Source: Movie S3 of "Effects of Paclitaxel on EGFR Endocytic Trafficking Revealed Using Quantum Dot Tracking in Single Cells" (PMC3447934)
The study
The authors label EGF receptors on living A549 human lung carcinoma cells with biotin-EGF and streptavidin quantum dots (655 nm), let them internalise by warming from 4°C to 37°C, and track the dots in single cells with and without the microtubule-stabilising drug paclitaxel.

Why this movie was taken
It shows a cell treated with 100 nM paclitaxel for 4 h before labelling; Movie S2 is the untreated control. White spots are EGF-quantum dots (single or aggregated), marking EGF receptors and the vesicles carrying them. They are overlaid on a grey DIC image of the cell; DIC was taken only before and after each 30 min fluorescence run, so it is not live. In DIC the nucleus is the ovoid region surrounded by high-contrast vesicular structures. Epifluorescence, one focal plane. Clock in min:sec, 00:00 to 59:30, about 30 s per frame; in the paper's text, time 0 is 5 min after internalisation starts. Scale bar probably 10 µm (as in Figure 2).

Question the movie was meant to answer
How do the EGF-quantum dots move, and where in the cell are they, over one hour in a paclitaxel-treated cell?

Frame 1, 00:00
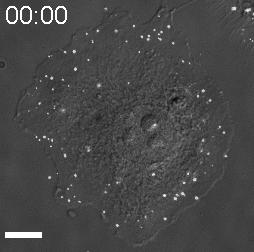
This A549 lung carcinoma cell carries EGF receptors on its plasma membrane, each visible only where it has bound EGF coupled to a quantum dot. In carcinoma cells generally, EGF binding activates the receptor and triggers its endocytosis, largely through clathrin-coated pits. Early endosomes then carry it along microtubules, with dynein hauling cargo toward the minus ends near the nucleus, where receptors are sorted for recycling or lysosomal degradation. Paclitaxel binds β-tubulin, stabilises microtubules and, over hours, often bundles them away from the centrosome. The experiment therefore asks whether receptor cargo can still find its way inward when its tracks are present but no longer dynamic or normally arranged.

About 5 minutes into warming, the receptors are still near where they bound ligand: most EGF-quantum dots lie in the thin outer cytoplasm and along the cell margin, while the granular interior around the nucleus holds few. Many are separate points of unequal brightness, consistent with single dots alongside aggregates or vesicles carrying several. A few blurred spots probably sit above or below the focal plane. One frame cannot separate surface receptors from those already in early endosomes, though at this stage both are probably present. No perinuclear cluster has formed.

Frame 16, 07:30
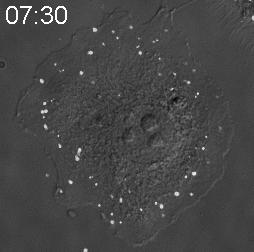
The cell is pooling its EGF receptors into fewer, larger carriers, while their journey inward has barely begun. The many small EGF-quantum dots of the thin outer cytoplasm fall from more than a hundred to about seventy, mostly within the first three or four minutes, and the survivors are larger and brighter. On the upper and lower flanks the population lies one to two micrometres further in; on the left and upper-left margins it has hardly moved. A spot just beyond the cell edge has barely moved, so stage drift is an unlikely cause.

Near the indented margin, bright carriers come together into an elongated pair that persists. This fits early endosomes docking or fusing, although neighbours closer than the optical resolution would look similar. Blinking and loss of focus could also hide some dim dots. In HeLa and A549 cells carrying the same kind of label, carrier number likewise falls as each one brightens, read as endosome fusion (PMC5546484).

The small inward shift is probably short dynein-driven runs separated by pauses; actin retrograde flow could carry any receptors still on the surface. Receptors remain in a broken ring outside the nucleus, with no perinuclear cluster.

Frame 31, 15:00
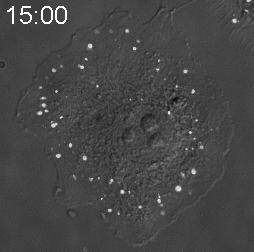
The cell goes on moving its receptor carriers inward slowly, with most now at the border of the granular cytoplasm and a minority deeper. Their average distance from the nuclear edge falls by only about a micrometre over this interval, no slower than before. On several flanks, large EGF-quantum dot carriers only jostle over a micrometre or so, some drifting back outward. Smaller, dimmer spots appear deeper, and by 15:00 a few lie at the nuclear edge. Small carriers probably make short dynein-driven runs, while larger ones are held by actin or by opposing dynein and kinesin; the spots' identities cannot be followed reliably at this sampling.

The elongated pair near the indented margin comes apart: at 08:00 its two members are separate, and by 08:30 they lie about 4 µm apart as two compact spots, the outer one nearer the margin. They therefore had docked or merely overlapped, not fused. In the neighbouring marginal cluster, too, pairs touch and separate, so part of the gathering I described earlier was reversible contact. Receptors still have no perinuclear cluster. That would fit paclitaxel-stabilised tracks failing to converge near the nucleus, but only the control can test it.

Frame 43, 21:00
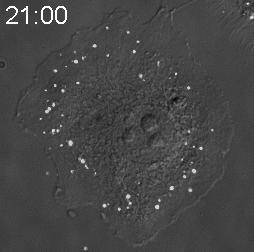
The cell is still holding its EGF receptors in a peripheral ring; carriers shift locally, but few advance toward the nucleus. The spots I described at the nuclear edge do not lead a wave of arrivals: the brightest stays for about a minute, then is lost from that site, and by 21:00 the central cytoplasm is nearly empty. These carriers may have reversed, blinked or left focus.

Near the indented margin, an outer carrier closes on an inner neighbour over several minutes until a single larger spot remains, fitting endosome docking or fusion, though overlap looks the same. Beside it, several carriers form a short file along the border of the granular cytoplasm, roughly tangential to the nucleus. They probably share a microtubule or paclitaxel-induced bundle; motors on such a track would move cargo around the ring rather than inward. The microtubules are unlabelled, so chance alignment remains possible.

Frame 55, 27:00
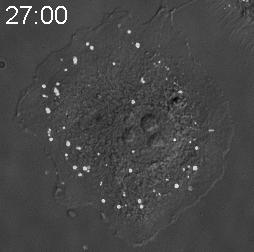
The cell now moves a few receptor carriers inward and keeps them there, while most stay in the peripheral ring. One bright EGF-quantum dot carrier leaves the cluster at the cell's lower end, covers most of its inward path, nearly 4 µm, between about 22:00 and 23:00, then wavers near the nucleus. On the opposite flank, another advances, holds from 23:00 to 26:30, and then steps some 3–4 µm to the nuclear edge. These uneven advances fit dynein runs interrupted by stalling or kinesin pulling back, so stabilised microtubules probably still support inward transport here.

A small carrier overlies the nucleus, a few micrometres inside its lower edge, and keeps its site from 22:00 to 27:00 apart from a brief loss at 25:00, probably from blinking. It outlasts the earlier visitors. Epifluorescence cannot place it in depth, but a vesicle resting above or below the nucleus is likelier than one inside it. There is still no perinuclear cluster.

Near the indented margin, two large carriers barely move. Below them, small ones form a longer, curved file along the granular border by 25:00, then scatter. That strengthens the case for a shared curved track, though the microtubules remain unseen.

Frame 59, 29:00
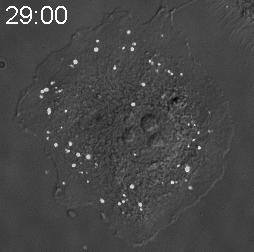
The cell's inward transport proves reversible. The large EGF-quantum dot carrier that had run in from the lower end holds near the nucleus until 28:30; by 29:00 its site is empty and a similar bright carrier lies partway back toward that cluster. This is most simply one outward run, probably by kinesin after dynein lost its hold, though a swap of spots between frames is possible. It corrects my earlier suggestion that this carrier was retained. The small nuclear-edge carrier dims but roughly keeps its site, and the opposite-flank carriers creep only slightly inward.

Below the indented margin, a bright carrier advances over successive frames into an oblique file with others, while on the far upper flank small carriers line up along the granular border. Shared microtubules or bundles could explain both files, but neither track is visible.

In the marginal cluster above the indentation, carriers merge into one spot at 28:30 and are resolved again at 29:00, supporting reversible contact over fusion. The peripheral ring persists.

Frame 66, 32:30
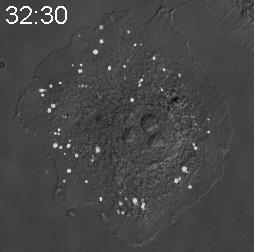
The cell is still moving receptor carriers both ways, with no net gathering at the nucleus. A small carrier leaves the marginal cluster above the indentation and advances inward in steps from 29:30 to 32:00, probably driven by dynein. At 32:30 a row of faint points takes its place, perhaps several quantum dots separating, or one blinking as it moves. From the oblique file below the indentation, a large carrier apparently jumps about 5 µm inward between 30:00 and 31:30, then slips partway back; a pause or refocus between imaging runs near 30:00 could exaggerate that jump.

The carrier that had left the nuclear region returns to the lower cluster, strengthening the case for an outward, probably kinesin-driven run. The small carrier overlying the nucleus is last seen at 30:30, after more than eight minutes at one site, so it may have left, blinked or defocused. Elsewhere a bright spot now lies near the upper margin, possibly receptor returning outward, but recycling to the membrane cannot be shown. The peripheral ring persists.

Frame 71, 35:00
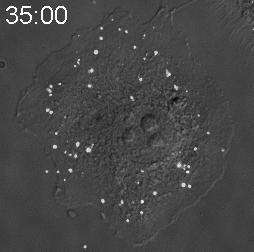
The cell keeps shuttling receptor carriers both ways around the granular border without collecting them at the nucleus. The faint row above the indentation resolves into one bright carrier that edges inward, then holds from 34:00, so one mobile carrier whose quantum dot signal flickered is now likelier than several dots separating. From the oblique file below, the large carrier drifts further back outward, briefly swelling as a neighbour overlaps it.

In the lower cluster, one carrier advances obliquely inward over two minutes, while another steps outward between 33:00 and 33:30 and then stays put. A quantum dot lying off the cell holds still, so stage drift does not explain these opposite movements. They fit dynein and kinesin working on the same stabilised network, or microtubules of mixed orientation; the frames cannot separate these.

One bright carrier wavers above the nucleus throughout, but no others gather around it and the peripheral ring persists.

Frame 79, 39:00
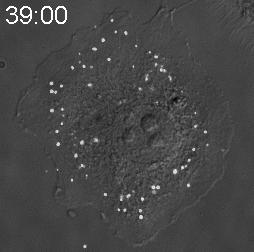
The cell moves several receptor carriers around the granular border, while inward runs stay rare. On the flank opposite the indentation, one large EGF-quantum dot carrier leaves a small, stationary partner and makes a rapid tangential run of about 5 µm between 35:30 and 36:30 toward the lower cluster. By 38:30 it lies beside another carrier, yet the two are still resolved at 39:00, so docking is possible but fusion is not shown. Other carriers there now form a curved file. This strengthens the case for motors using curved microtubules or bundles, although the tracks remain unseen.

Below the indentation, the large carrier I described drifting outward reverses, but travels mostly around the nucleus: by 37:30 it has moved about 4 µm along the ring and only about a micrometre closer, then blurs as it holds, perhaps rising out of focus over thicker cytoplasm. Above the nucleus, one carrier steps inward as the other leaves the nuclear edge; they apparently meet at 36:30 as one elongated spot, which then drifts outward. More spots are resolved in the lower cluster; separation, arrivals or refocusing could explain this. The peripheral ring persists without a perinuclear cluster.

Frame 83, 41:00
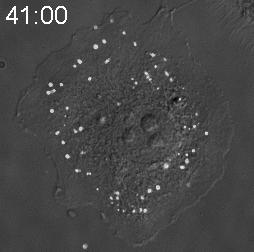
The cell keeps hauling receptor carriers in opposite directions on the same flank. Below the indentation, the large EGF-quantum dot carrier meets its outer neighbour in an irregular clump at 40:00. By 40:30 separate carriers are resolved again, so contact is likelier than complete fusion, although exchange of receptors or membrane cannot be excluded. A bright spot then advances toward the nucleus and blurs by 41:00, probably leaving focus, while a nearby carrier creeps steadily outward. Dynein and kinesin probably share this stabilised network.

On the opposite flank, a large carrier edges inward after 40:00, leaving its curved file. The touching pair nearer the lower cluster separates by 40:00 and stays apart, weakening my suggestion of docking there. Within that cluster, a short radial file at 40:00 breaks up by 40:30, showing that alignments can be brief and need not mark a lasting bundle. The ring persists without perinuclear gathering.

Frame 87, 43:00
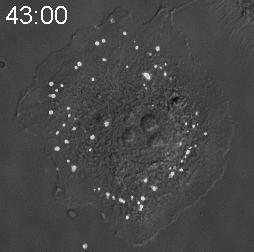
The cell now holds two large receptor carriers beside the nucleus, while traffic elsewhere still runs both ways. Below the indentation, one large EGF-quantum dot carrier advances between 41:00 and 42:00, then largely stalls. The blurred carrier ahead of it is not resolved at 42:00, but a similar spot reappears at 42:30 and is sharp by 43:00, supporting my suggestion that it left focus. A neighbour meanwhile shifts outward, again fitting opposing dynein and kinesin activity on this flank.

On the opposite flank, the large carrier that had edged inward drifts back to the granular border, where carriers again form an oblique file. The lower cluster also rearranges into a tangential row by 42:00 that stays recognisable at 43:00, so probable shared tracks may guide cargo around the ring.

On the upper flank, scattered carriers give way to one bright clump by 43:00, through endosome clustering, fusion or mere overlap. Two carriers near the nucleus are not yet a perinuclear cluster.

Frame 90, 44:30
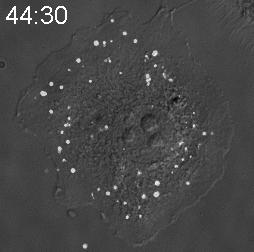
The cell keeps redistributing receptor carriers around and across its ring, with no advance into a perinuclear cluster. On the flank opposite the indentation, a large EGF-quantum dot carrier leaves the oblique file and steps around the granular border toward the lower cluster, passing a similar carrier that barely moves. Their different behaviour suggests that motor engagement or tethering varies from carrier to carrier. The lower cluster's tangential row breaks up, one carrier stepping inward, so that shared track, if real, guided cargo only briefly.

Above the indentation, a large carrier moves outward toward the margin, mostly between 44:00 and 44:30, probably by kinesin; return to the surface cannot be shown.

The upper-flank clump opens into a short file of separate spots, favouring clustering or overlap over the complete fusion I considered earlier.

The two carriers beside the nucleus roughly hold position but dim, while a third, fainter spot appears between them at 43:30. Defocus, blinking or carrier splitting could explain this, so their dimming does not demonstrate receptor degradation.

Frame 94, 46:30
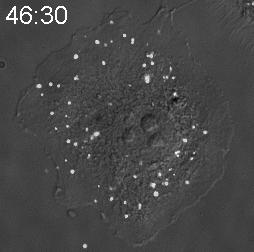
The cell brings receptor carriers together beside the nucleus, but its transport still runs both ways. The signal here weakens at 45:00, then returns brightly at 45:30, supporting defocus or blinking over receptor degradation. By 46:30 much of it lies in one elongated clump, through clustering, fusion or overlap. The clump creeps outward as it forms, so it is not the start of a stable perinuclear cluster.

From the ring on the same flank, a large EGF-quantum dot carrier apparently jumps inward between 45:00 and 45:30, then slows, as a dynein run followed by stalling would. In the lower cluster, another advances obliquely inward from 45:30.

Above the indentation, the outward-moving carrier nears the margin by 45:30, appears as several small points at 46:00, then as one bright spot with a small neighbour. Brief separation or blinking during movement could explain this. The upper-flank file closes into a clump again, strengthening reversible contact. The ring persists.

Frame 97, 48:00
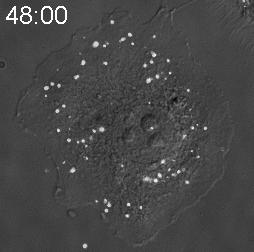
The cell brings its lower cluster of receptor carriers closer to the nucleus, while much of its other traffic is still reversible. Between 46:30 and 48:00, large EGF-quantum dot carriers that lay about 6–8 µm below the nuclear edge crowd together, then spread into a curved row only about 4 µm from it, as another large carrier steps around the nucleus toward them. Short dynein runs along curved, probably bundled, tracks would fit; identities within the crowd are uncertain.

Below the indentation, the elongated clump stops creeping outward and moves toward the nucleus by 47:00; by 48:00 it is a compact spot with smaller carriers strung behind it, back to the ring. This roughly radial file suggests that some paclitaxel-stabilised microtubules still point inward, though no track is visible.

Above the indentation, the carrier that had neared the margin turns back by 48:00, making a lasting return to the surface unlikely. A clump above the nucleus also separates, again favouring contact over fusion.

A spot appears over the nucleus at 48:00; epifluorescence cannot distinguish a vesicle above or below it from nuclear entry, which is less likely. The ring persists, but is now lopsided, closest to the nucleus on the lower flank.

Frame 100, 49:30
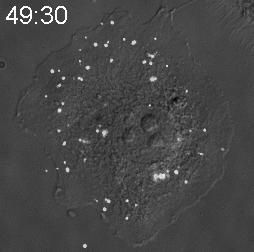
The cell is gathering receptor carriers into a clump close below the nucleus, without bringing it to the nuclear edge. In the lower cluster, the curved row of EGF-quantum dot carriers collapses into two clumps by 48:30 and one uneven clump by 49:00, which lies elongated along the ring at 49:30, about 3–4 µm from the nucleus. Motors probably bring these endosomes together on a shared stabilised bundle; its lobes favour clustering over complete fusion.

Below the indentation, the leading carrier creeps slightly inward as a smaller companion touches it and separates again. The carriers behind do not follow: their file shortens to a faint streak, so that inward route, if real, was used only briefly.

Above the indentation, a large carrier apparently steps along the margin rather than inward, and its neighbours rearrange, again fitting tangential tracks.

The spot over the nucleus is gone by 48:30, which fits a vesicle leaving focus or blinking and gives no support for nuclear entry. A small carrier at the upper nuclear edge keeps its site, as it has almost without a break since 41:30, so a carrier that does arrive can be held there. Elsewhere the ring persists.

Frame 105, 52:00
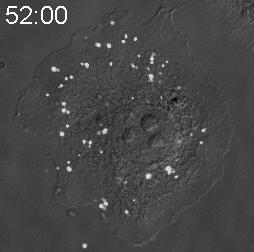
The cell pulls its clustered receptor carriers apart again, still a few micrometres short of the nucleus. The elongated clump in the lower cluster opens into a row along the ring at 50:00. Its members pair, separate at 51:00 and pair again, and by 52:00 lie as one round spot and one lobed clump. Such quick exchange favours endosomes repeatedly touching, as motors shuttle them along probable shared tracks, over complete fusion. The new round spot could be a fusion or an overlap.

Below the indentation, the leading EGF-quantum dot carrier and its companion stay joined from 50:00, then a dimmer spot is resolved beside it at 52:00. The pair barely advances, probably stalled or tethered. The carriers behind brighten and separate without catching up, but one small carrier moves inward after 51:00, perhaps on a brief dynein run.

The upper nuclear-edge carrier holds until 51:30, then disappears from its site as dim spots appear nearby. It had stayed there for about ten minutes, so its attachment was long but not permanent; it may have moved, blinked or defocused. On the upper and left flanks the ring persists.

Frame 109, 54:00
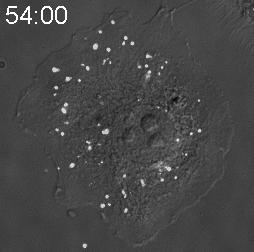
The cell disperses its lower cluster while some of that cargo apparently reaches the nuclear edge. The round EGF-quantum dot carrier holds until 52:30, steps over 2 µm away from the nucleus by 53:00, then largely stalls. It fits a brief kinesin run. Between 53:30 and 54:00 it shrinks to an elongated streak while the lobed clump breaks into separate spots and faint points, again favouring touching endosomes over complete fusion. At 54:00 a blurred patch lies beside these points, against the lower nuclear edge: probably carriers out of the focal plane, above or beneath the thick nuclear region. Part of the clump may therefore have moved inward and in depth.

Between this cluster and the lower margin, small carriers appear at 52:30 and by 54:00 form a file pointing roughly toward the nucleus. A shared microtubule or bundle is plausible, but unseen.

Below the indentation, the leading carrier stays in place, a small companion now resolved beside it, so it is probably stalled or tethered. Its followers regroup without catching up. On the opposite flank, a small carrier appears near the nuclear edge by 52:30 and stays. A few arrivals are not yet a perinuclear cluster, and elsewhere the ring persists.

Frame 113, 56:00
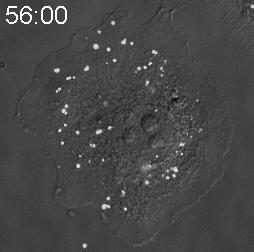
The cell now holds receptor cargo against the lower edge of its nucleus, while carriers elsewhere still shift both ways. The blurred patch of EGF-quantum dots seen at 54:00 persists: it slides along the nuclear edge by 55:00 and is broader at 55:30 and 56:00. It is probably a group of carriers above or below the focal plane, so this plane alone underestimates arrivals. Around it the lower cluster lies mostly within 5 µm of the nucleus.

Below the indentation, the leading carrier slips outward by 54:30. At 55:00 two bright carriers lie further out and hold, while only a faint spot remains ahead of them. By 56:00 one lies further outward, one a little further in, and a third has appeared at the nuclear edge. Identities are uncertain, but firm tethering, which I suggested earlier, now looks unlikely. Stalling with opposing dynein and kinesin fits better.

On the upper flank, a carrier apparently steps around the ring by 55:00, pauses, then returns to a short tangential file. The lower radial file fragments and fades by 55:30 without visible delivery, though cargo leaving focus would not be seen. Nearby, the streaked carrier is compact again, making lasting breakup unlikely. Upper and left flanks keep their ring.

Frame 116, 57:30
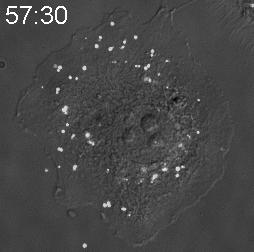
The cell takes back its innermost cargo on one flank but keeps some beside the nucleus on another. Below the indentation, the large EGF-quantum dot carriers nearest the nucleus retreat outward, mostly between 56:00 and 56:30, and bunch beside a pair already lying further out. They blur at first, then sharpen into a stalled group by 57:30. Kinesin probably wins over dynein here, with some movement through focus, although identities may have swapped.

At the lower nuclear edge, the blurred patch is strongest at 56:30, edges a micrometre or two outward by 57:00, and fades by 57:30 as sharper spots appear beside it. Carriers there are probably coming into the focal plane, so some of this cargo was near the nucleus but hidden.

A spot over the nucleus appears at 57:00 and weakens by 57:30, fitting defocus or blinking better than nuclear entry. On the opposite flank, the lower cluster spreads into a row along the ring as a large carrier steps toward it, again fitting tangential tracks.

The spot that brightens just outside the DIC outline is the off-cell dot that has kept its place and blinked throughout, so it says nothing about receptor recycling. The upper and left parts of the ring persist.

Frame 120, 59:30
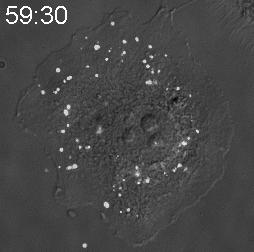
The cell ends the hour with part of its EGF receptor cargo close below the nucleus and the rest still in a ring. The lower cluster divides into two groups, one reaching to within 1–2 µm of the nuclear edge, and a curved file sharpens beside the nucleus. The spot over the nucleus returns at the same site by 58:30, as a blinking vesicle above or below it would.

Below the indentation, the largest EGF-quantum dot carrier creeps inward, then jumps toward the nucleus between 59:00 and 59:30, dimming and blurring, which fits a late dynein run into thicker cytoplasm; smaller companions stay behind. Above the indentation, small carriers line up toward the margin at 59:00, and a bright one lies at the outer end by 59:30, probably after a kinesin run. The lower radial file reappears at 59:00.

The average carrier is still about 10 µm from the nuclear edge, against 14 µm at the start. In the untreated control cell (Movie S2), carriers closed from about 12 to 5 µm within 15 minutes and ringed the nucleus; in HeLa cells almost all EGF-quantum dots are juxtanuclear by 60–120 minutes (PMC5546484). Inward transport is therefore slow and lopsided here, probably because tracks converge poorly; one cell of each cannot prove the cause.

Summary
A549 cells internalise EGF-bound receptors, which endosomes normally carry along microtubules toward the nucleus, dynein pulling inward and kinesin outward. At 00:00 this paclitaxel-treated cell held its EGF-quantum dots mostly near the margin, on average about 14 µm from the nuclear edge. By 07:30 it had pooled more than a hundred spots into about seventy brighter ones, consistent with endosomes merging, though blinking and focus also affect brightness. Inward movement was slow from the start: about 12 µm remained at 15:00 and 11 µm at 29:00.

The cell then shuttled carriers both ways. One ran inward near 22:00–23:00 and apparently retreated by 29:00; another ran around the ring at 35:30–36:30. On the upper and left flanks net inward progress largely stopped, and an advanced group below the indentation retreated at 56:00–56:30. On the lower flank it continued, from about 11 µm to 4 µm, with a blurred, out-of-focus patch against the nuclear edge at 54:00–57:00. Paclitaxel probably leaves motors working on tracks that converge poorly, but neither motors nor tracks were visible.

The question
The carriers mostly jitter, stall or make short runs inward, outward and around the cell, with a slow net drift inward. Compare 00:00 (marginal), 29:00 (ring at the granular border), 49:30 (clump 3–4 µm below the nucleus) and 59:30 (lopsided ring, close to the nucleus only on the lower flank). The average ends near 10 µm from the nucleus. In the untreated cell of Movie S2, carriers closed from about 12 to 5 µm within 15 minutes, ringed the nucleus, and pooled into fewer and much brighter spots.

The movie answers location fairly well for this focal plane, though cargo above or below the nucleus is blurred or missed. It answers movement only partly: 30 s sampling, blinking, defocus and the pause near 30:00 make identities and speeds uncertain. One treated and one control cell, of different shape, suggest but cannot prove that paclitaxel delays inward transport.

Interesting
1. Carriers cluster and separate repeatedly (08:00–08:30; 40:00–40:30; 49:00–52:00). Endosomes may touch or tether without fully fusing, perhaps exchanging membrane; one pairing (21:00) stayed together for minutes. I am fairly confident of the separations, but not of physical contact. Two-colour EGF-quantum dots with labelled Rab5, imaged faster and in three dimensions, would test for contact and content mixing.

2. Carriers form files along the ring (25:00, 29:00, 43:00), and briefly files pointing toward the nucleus (48:00, 54:00). Both could mark microtubule bundles that steer cargo; in other interphase cells paclitaxel gathers microtubules into dense rings around the nucleus with no single organising centre (PMC12863304). The files are visible, but shared tracks are only moderately likely. Live tubulin and plus-end labelling would reveal bundles; comparing alignments with randomised positions would test chance.

3. Inward drift is lopsided: the lower flank keeps closing on the nucleus for the whole hour while the upper-left flank hardly moves. Tracks may converge on one side of the nucleus, perhaps near a surviving organising centre, or the cell may simply be thinner there. I am confident of the asymmetry, not its cause. Labelled centrosome and microtubules, with acute dynein inhibition, could distinguish these.

